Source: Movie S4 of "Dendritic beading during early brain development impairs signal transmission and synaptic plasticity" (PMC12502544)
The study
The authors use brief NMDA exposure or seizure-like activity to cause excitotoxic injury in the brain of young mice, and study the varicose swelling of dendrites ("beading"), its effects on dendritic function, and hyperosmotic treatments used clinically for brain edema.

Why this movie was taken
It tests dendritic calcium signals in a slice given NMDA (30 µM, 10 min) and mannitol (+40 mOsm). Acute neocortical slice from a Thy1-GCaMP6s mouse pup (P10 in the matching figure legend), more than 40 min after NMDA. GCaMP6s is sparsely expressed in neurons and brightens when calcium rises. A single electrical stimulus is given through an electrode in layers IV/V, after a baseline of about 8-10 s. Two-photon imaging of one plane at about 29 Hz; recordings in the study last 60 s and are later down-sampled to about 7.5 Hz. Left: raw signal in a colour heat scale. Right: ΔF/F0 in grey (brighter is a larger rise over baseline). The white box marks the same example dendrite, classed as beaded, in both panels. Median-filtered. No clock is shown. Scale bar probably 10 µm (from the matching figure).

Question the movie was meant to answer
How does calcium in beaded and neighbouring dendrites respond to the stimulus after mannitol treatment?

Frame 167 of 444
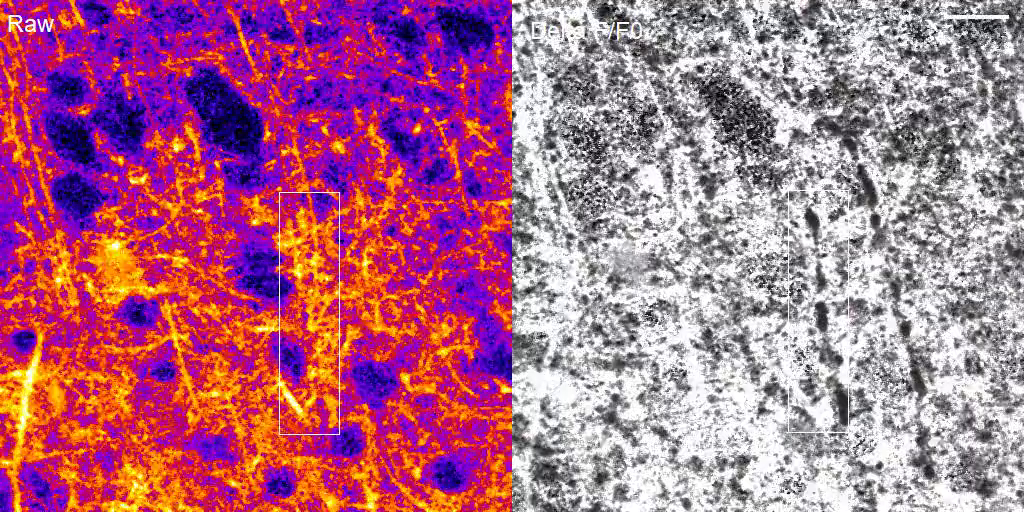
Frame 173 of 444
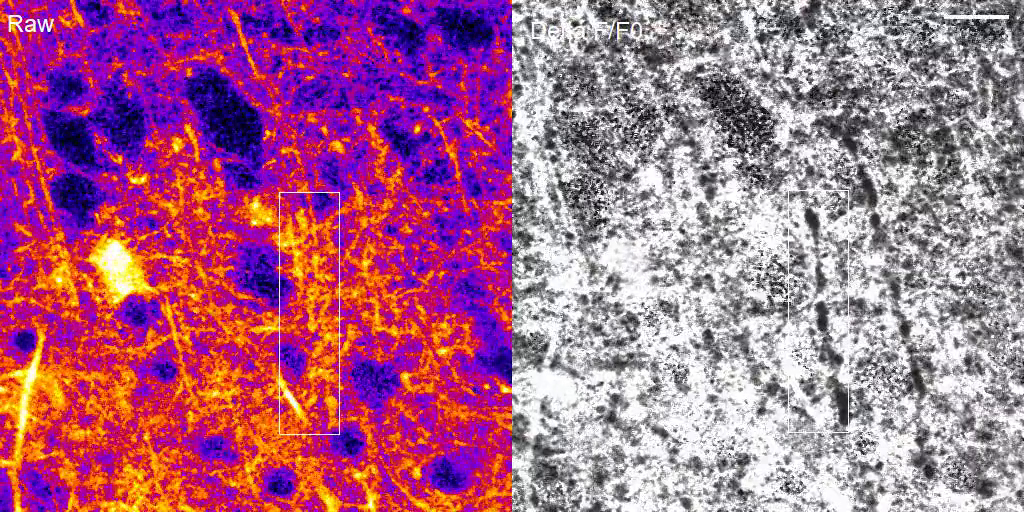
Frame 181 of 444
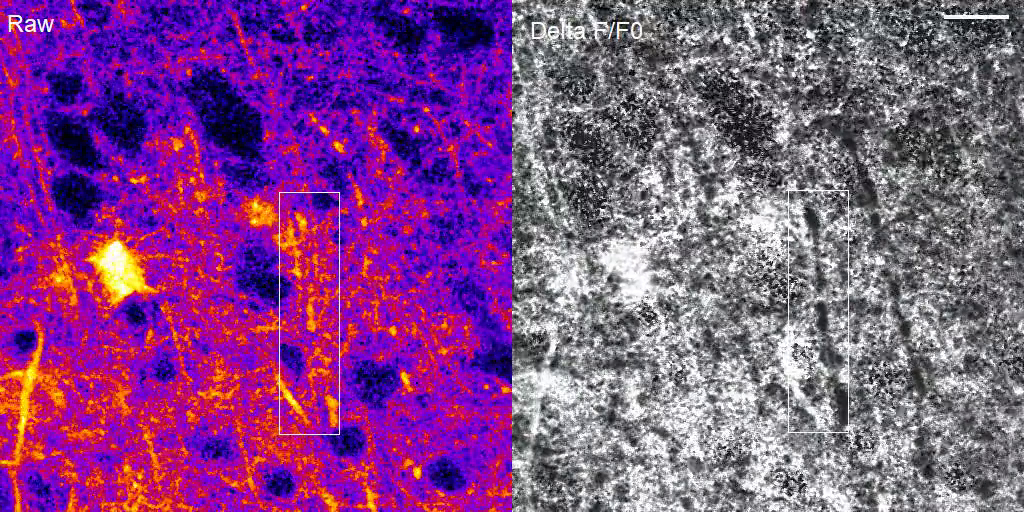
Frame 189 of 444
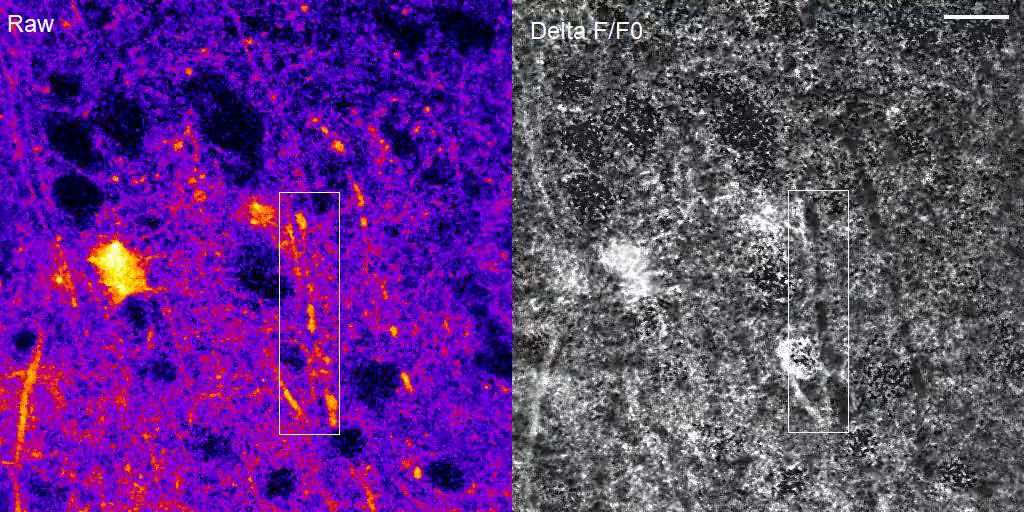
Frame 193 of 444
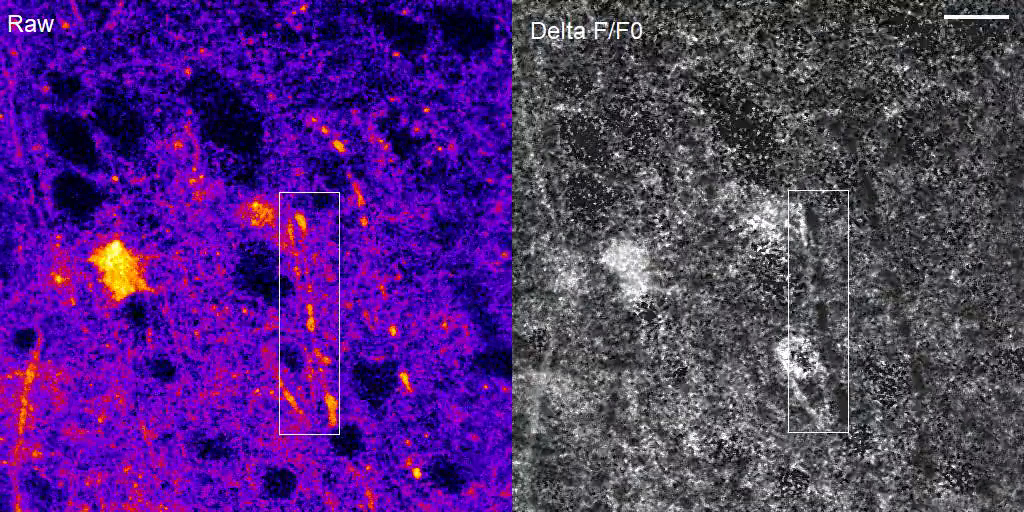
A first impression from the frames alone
Resting brightness and evoked response run in opposite directions: bright beads stay almost silent while dendrites nearly invisible at rest respond strongly. Seen: both beaded dendrites are among the brightest structures before the stimulus, yet become dark continuous silhouettes in delta F/F0, including the stretches between beads. Smooth processes near the left edge and at the box's lower left are dim at rest and then shine. The earlier notes put the beads' raw gain at about half that of the adjacent neuropil, close to the gain of unlabelled gaps. Inference: resting calcium may already be near the top of the GCaMP6s range, or the segments may be depolarized or disconnected. A high F0 also lowers the ratio, so the ratio alone does not prove silence. The large soma, faintly visible at rest, still responds well, so brightness alone does not explain the failure.

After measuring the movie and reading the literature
Bright swollen dendrites show little calcium response
Beads on swollen dendrites that already glow at rest brighten no more than stray light from their surroundings would explain when the slice is stimulated, whereas dim smooth dendrites light up strongly; the paper already reports this.

What cannot be settled comes first: one sensor, with no calcium-insensitive marker and no calibration, cannot tell a full indicator from a membrane that admits no calcium, nor bright calcium from swollen volume. The cause is untested.

After an excitotoxic NMDA pulse some dendrites become strings of beads. The first reader saw two such dendrites, bright at rest, turn dark in the response panel while dim smooth processes lit up. A large denominator could do that, so I converted the raw colours back to intensity.

The beads do fail in absolute terms. Fifteen of 15 resting-bright components rise less than their surroundings (24-61 against 48-104), while two of 2 smooth processes rise by 177-189. Unlabelled cell bodies show how much stray light leaks in: about 0.49-0.70 of the surroundings. Subtracting the median share leaves no rise in 10 of 11 beads on my traces of the two dendrites, and the upper share leaves none in 11 of 11. Bead pixels also rise less than all 24 sideways-shifted copies of each path.

Several measurements go the other way. Four of the 15 components keep a small excess at the median share, three of them off the traces or beyond a trace end. A single share over-subtracts five beads. Bright values may be compressed by about 30%, which narrows the gap but does not close it. The stretches between beads are not silent: on the boxed dendrite they rise more than 21 of 24 shifted paths, and look dim in the ratio because they start brighter; on the neighbour they are somewhat weak. Brightness opposes response only above a middling level. So the reader's beads are confirmed, the continuous silhouette only as a ratio effect.

In Movie S3, one of two beads can be tested. It rises no more than its background while dim parts of the same dendrite respond; the other is at the display ceiling. Movie S2 has no evoked stimulus.

None of this is new. Figure 6's title states both halves, Figure 8H plots this dendrite, the movie legend says beads stay black, and the Discussion proposes high local calcium, depolarization or failed extrusion. In another paper on neonatal GCaMP6s slices, none of 39 tonically bright neurons responded. What is left is a check in absolute fluorescence with its limits, and a lead: the one responding bead row of Figure 8H fits the stretch between beads better than the bead it names.

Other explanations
1. High F0 merely lowers the ratio: for beads rejected, since absolute rise is below all 24 of 24 shifted paths on both dendrites, about 5%. For stretches between beads on the boxed dendrite it is the favoured explanation.
2. Display clipping or compression: clipping rejected in S4 (beads peak 135-171, other structures 205-222). Mild compression of about 30% is likely but does not make bead rises equal to smooth dendrites. It spoils S3 bead 2. About 5% as the main cause.
3. Indicator near its ceiling while calcium still rises: for, bright and flat; against, nothing direct. Untested, about 35%.
4. No calcium influx at the bead (depolarized or cut-off membrane): for, flat; S3 dim segments on both sides do rise, so the branch is not wholly silent. Untested, about 35%.
5. Brightness is volume or retained indicator: untested without a red marker, about 20% as the main cause of brightness; does not explain the missing rise.
6. Debris or axonal varicosities: about 10%; components line up on dendrite-like processes, but identity was not traced to a soma.

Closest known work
PMC12502544 (opened, source): same dendrite, same observation, same interpretation as a hypothesis. Left as new: only the check in absolute fluorescence, with its limits.
PMC11232372 (opened): nearest other paper. Thy1-GCaMP6s neonatal slices; GCaMP-filled neurons with tonically high fluorescence, 0 of 39 (7 slices) responded to NMDA puffs or 4-AP activity. Same pattern, bright at rest and silent when driven; differs in being cell bodies after slicing trauma, not beads after NMDA and mannitol.
PMC11816953 and PMC3137632 (not opened, abstract openings only): dendritic blebbing or acute dendritic injury; no evoked bead calcium in the openings.

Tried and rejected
Clipping, motion, repeated frames; F0-denominator artefact for beads. My first idea that stretches between beads are graded-silent came out against on the boxed dendrite. My first wording that beads rise no more than unlabelled gaps was too wide: 3 of 15 components exceed the seven gaps' range. One false component made of box outline was dropped (bead_309_313). Post-stimulus steps of -12 to +5 units were inconsistent and not pursued. First script failed on an import.

